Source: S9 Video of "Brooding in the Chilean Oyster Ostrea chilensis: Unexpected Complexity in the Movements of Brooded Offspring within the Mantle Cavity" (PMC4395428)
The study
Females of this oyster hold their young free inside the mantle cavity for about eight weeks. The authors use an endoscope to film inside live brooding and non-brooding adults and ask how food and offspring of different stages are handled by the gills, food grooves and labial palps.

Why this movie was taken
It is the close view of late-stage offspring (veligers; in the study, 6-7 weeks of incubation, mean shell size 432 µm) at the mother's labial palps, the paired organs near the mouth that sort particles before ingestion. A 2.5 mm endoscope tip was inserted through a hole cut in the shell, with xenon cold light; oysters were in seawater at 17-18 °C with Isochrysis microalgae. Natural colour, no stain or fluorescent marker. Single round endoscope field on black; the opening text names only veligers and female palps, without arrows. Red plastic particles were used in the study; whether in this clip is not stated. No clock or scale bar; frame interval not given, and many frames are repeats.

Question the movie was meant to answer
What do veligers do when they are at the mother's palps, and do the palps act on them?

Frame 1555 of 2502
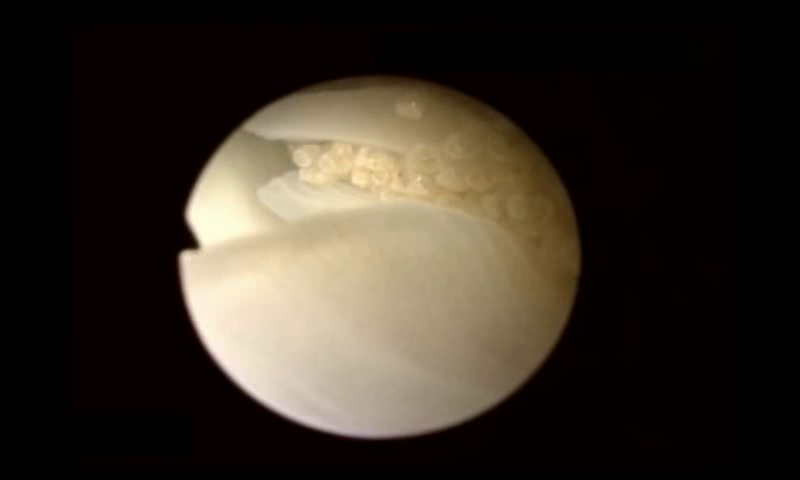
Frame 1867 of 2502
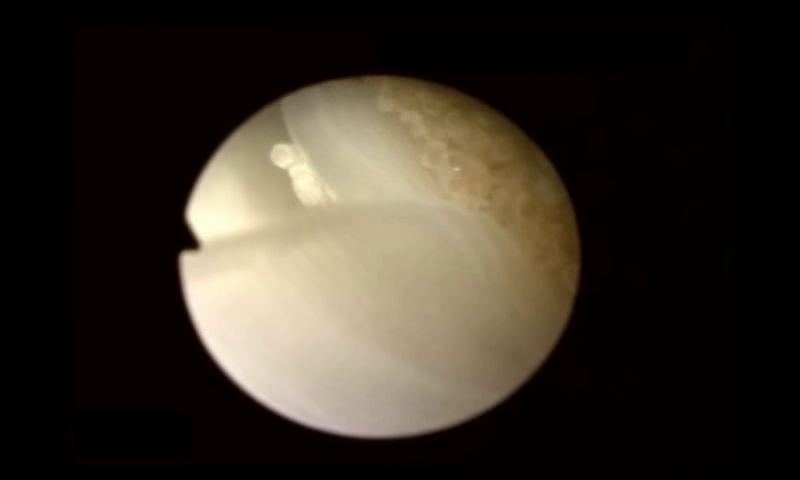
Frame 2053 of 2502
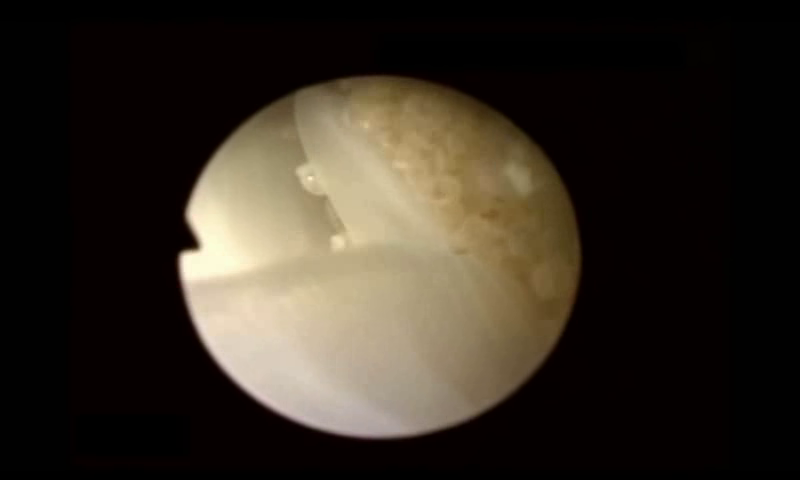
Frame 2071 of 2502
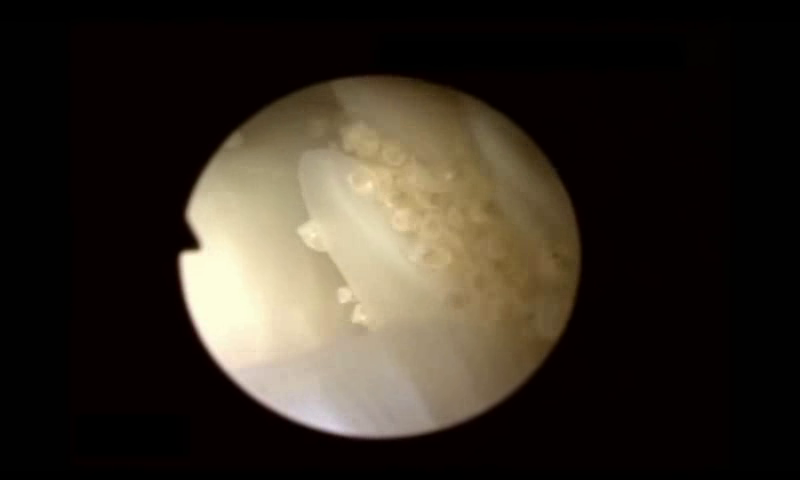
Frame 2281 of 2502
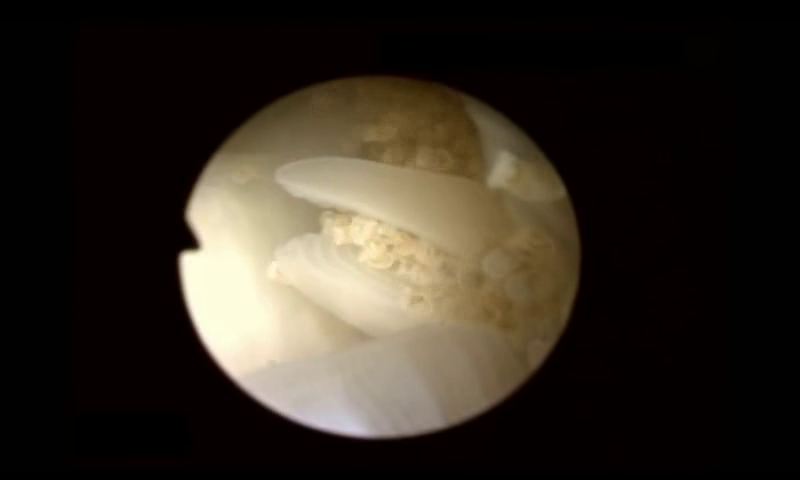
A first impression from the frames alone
A chain of veligers climbs the outer palp edge as a unit, with followers behind it. Bodies appear at the palp base one after another (1783, 1855-1867), form a small chain and move together toward the tip (1926). A smaller body follows on the same edge at a nearly constant spacing (1926-2053). Loose swimmers would not be expected to hug the edge and keep formation. A marginal ciliary tract with mucus would explain it, and notes cite a rejection tract on the free margin in Laternula elliptica. This is the clearest sign that palps may treat shelled offspring like rejected particles. Palp lengthening could add to the apparent advance, and mucus is not resolved.

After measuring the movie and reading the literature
Oyster larvae move tipward along mother's palp edge
In one event in one film of one mother oyster, a string of three or four late larvae and one larva behind it moved from the base toward the tip along the edge of her labial palp, faster than the palp surface beside them; what moved them was not seen.

What could not be tested comes first: this footage has no view of cilia or mucus, no dead veligers or beads on the same edge, and no view of what happens beyond the palp tip. The cause is therefore inferred. The evidence is one event in one movie of one female.

The brooding Chilean oyster keeps swimming young beside her own feeding organs. The first reader saw a chain of veligers climb the outer edge of the lower palp with a follower behind. That movement is there. Between frames 1766 and 1796 bodies come out from behind the gill at the palp base and line up against the edge. The string of three or four then travels tipward, its length changing only from 59 to 51 pixels, and one follower trails it by 45-47 pixels from 1906 to 1941. Formation is looser than the reader thought: part of the constant distance comes from the line between them tilting, the follower advances 15-28% less than the tail, it nearly stalls at 1976-2006, and after about 1956 the chain is out of view.

The main danger was palp movement, since larvae stuck to a moving palp would also keep formation. The palp does rise while the bodies emerge, so I claim nothing before 1891. After that I compared bodies, adjacent palp surface and gill. The tail advanced 39 pixels, palp -2, gill +0.5; the follower 26 against 2.5, and later 20 against -0.1 with the gill at 4.9. Artificial shifts were recovered at 65-96% in the first two windows; the third had no control of its own. Later the follower closes on the tip from 84 to 39 pixels and disappears near it, but the tip is curling, so that part is weak.

Carriage by the palp margin is the best fit, at about 58%. By analogy, embryos, which cannot swim, advance tipward in single file between palps in S12, and veligers hang in a clump at palp tips in S13. None of five other movies repeats a veliger chain on the free edge, though only two show palps clearly.

The paper reports palps cleaning mucus-bound offspring, including small veliger aggregates near the distal palps, but describes this movie as veligers swimming. Fig 1 draws a veliger on a palp's outer side without a path. A marginal rejection tract is described in Laternula, for particles. What remains new is one filmed case of larvae moving this way; that they are 'rejected' is not shown.

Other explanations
1. Palp lengthening, sliding out or curling with veligers stuck to it, about 20%. For: near-constant spacing (tail-follower, follower-third body) is expected if bodies are glued on; the palp rises during emergence; after 2071 the tip curls and shortens. Against: palp-surface flow is near zero while bodies advance 20-39 px. The late fall in follower-tip distance alone does not exclude it.
2. Swimming or creeping along the edge, about 11%. For: late veligers have a velum and the paper says they swim between palps; unequal speeds and the stall fit partly independent movement. Against: touching chain members move together; sustained contact with the edge.
3. Palp rotation revealing bodies on its far face, about 8%. For: the palp turns and edge bumps vanish after about 2240. Against: sustained one-way translation.
4. Water current, about 3%. Against: contact with the edge is kept.
Splice or camera movement does not explain it: the gill moved only 0.5-4.9 px in the same windows.

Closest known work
PMC4395428 (opened, source): the same palps clean mucus-bound embryos and small veliger aggregates near the distal palps. Different: no marginal route or chain; S9 is described as swimming.
PMC9745791 (opened, passages; Laternula elliptica): a rejection ciliary tract along the smooth ventral margin of the palp takes large or excess particles. Same: a marginal route for large material. Different: another order, carmine and mineral or organic particles, no brooded young.
What is left as new: one filmed case of veligers advancing as a string along the palp edge. Searches 20-23, 30, 31 and 37 gave nothing closer by title and opening; classic oyster palp papers are largely outside this index, so absence is weak evidence.

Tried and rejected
Palp sliding or stretching: tested by flow with synthetic control, judged unlikely for 1891-1956, less firmly for 1966-2016. A first flow test on deeper patches recovered 59-87% of synthetic shifts and showed small tipward palp movement at some steps (1861, 1876) but none comparable with the chain. Fraction of base-to-tip length before 2061: not measurable, tip out of field and base hidden. A straight-line kymograph of S12 failed beyond the base because the slit moves, so S12 rests on frames. A repeat within S9 was sought at 231-571 and 901-1281: crowded veligers behind the palp, no ordered chain in 16 sampled frames. Speed in micrometres per second: not computable without clock or scale.

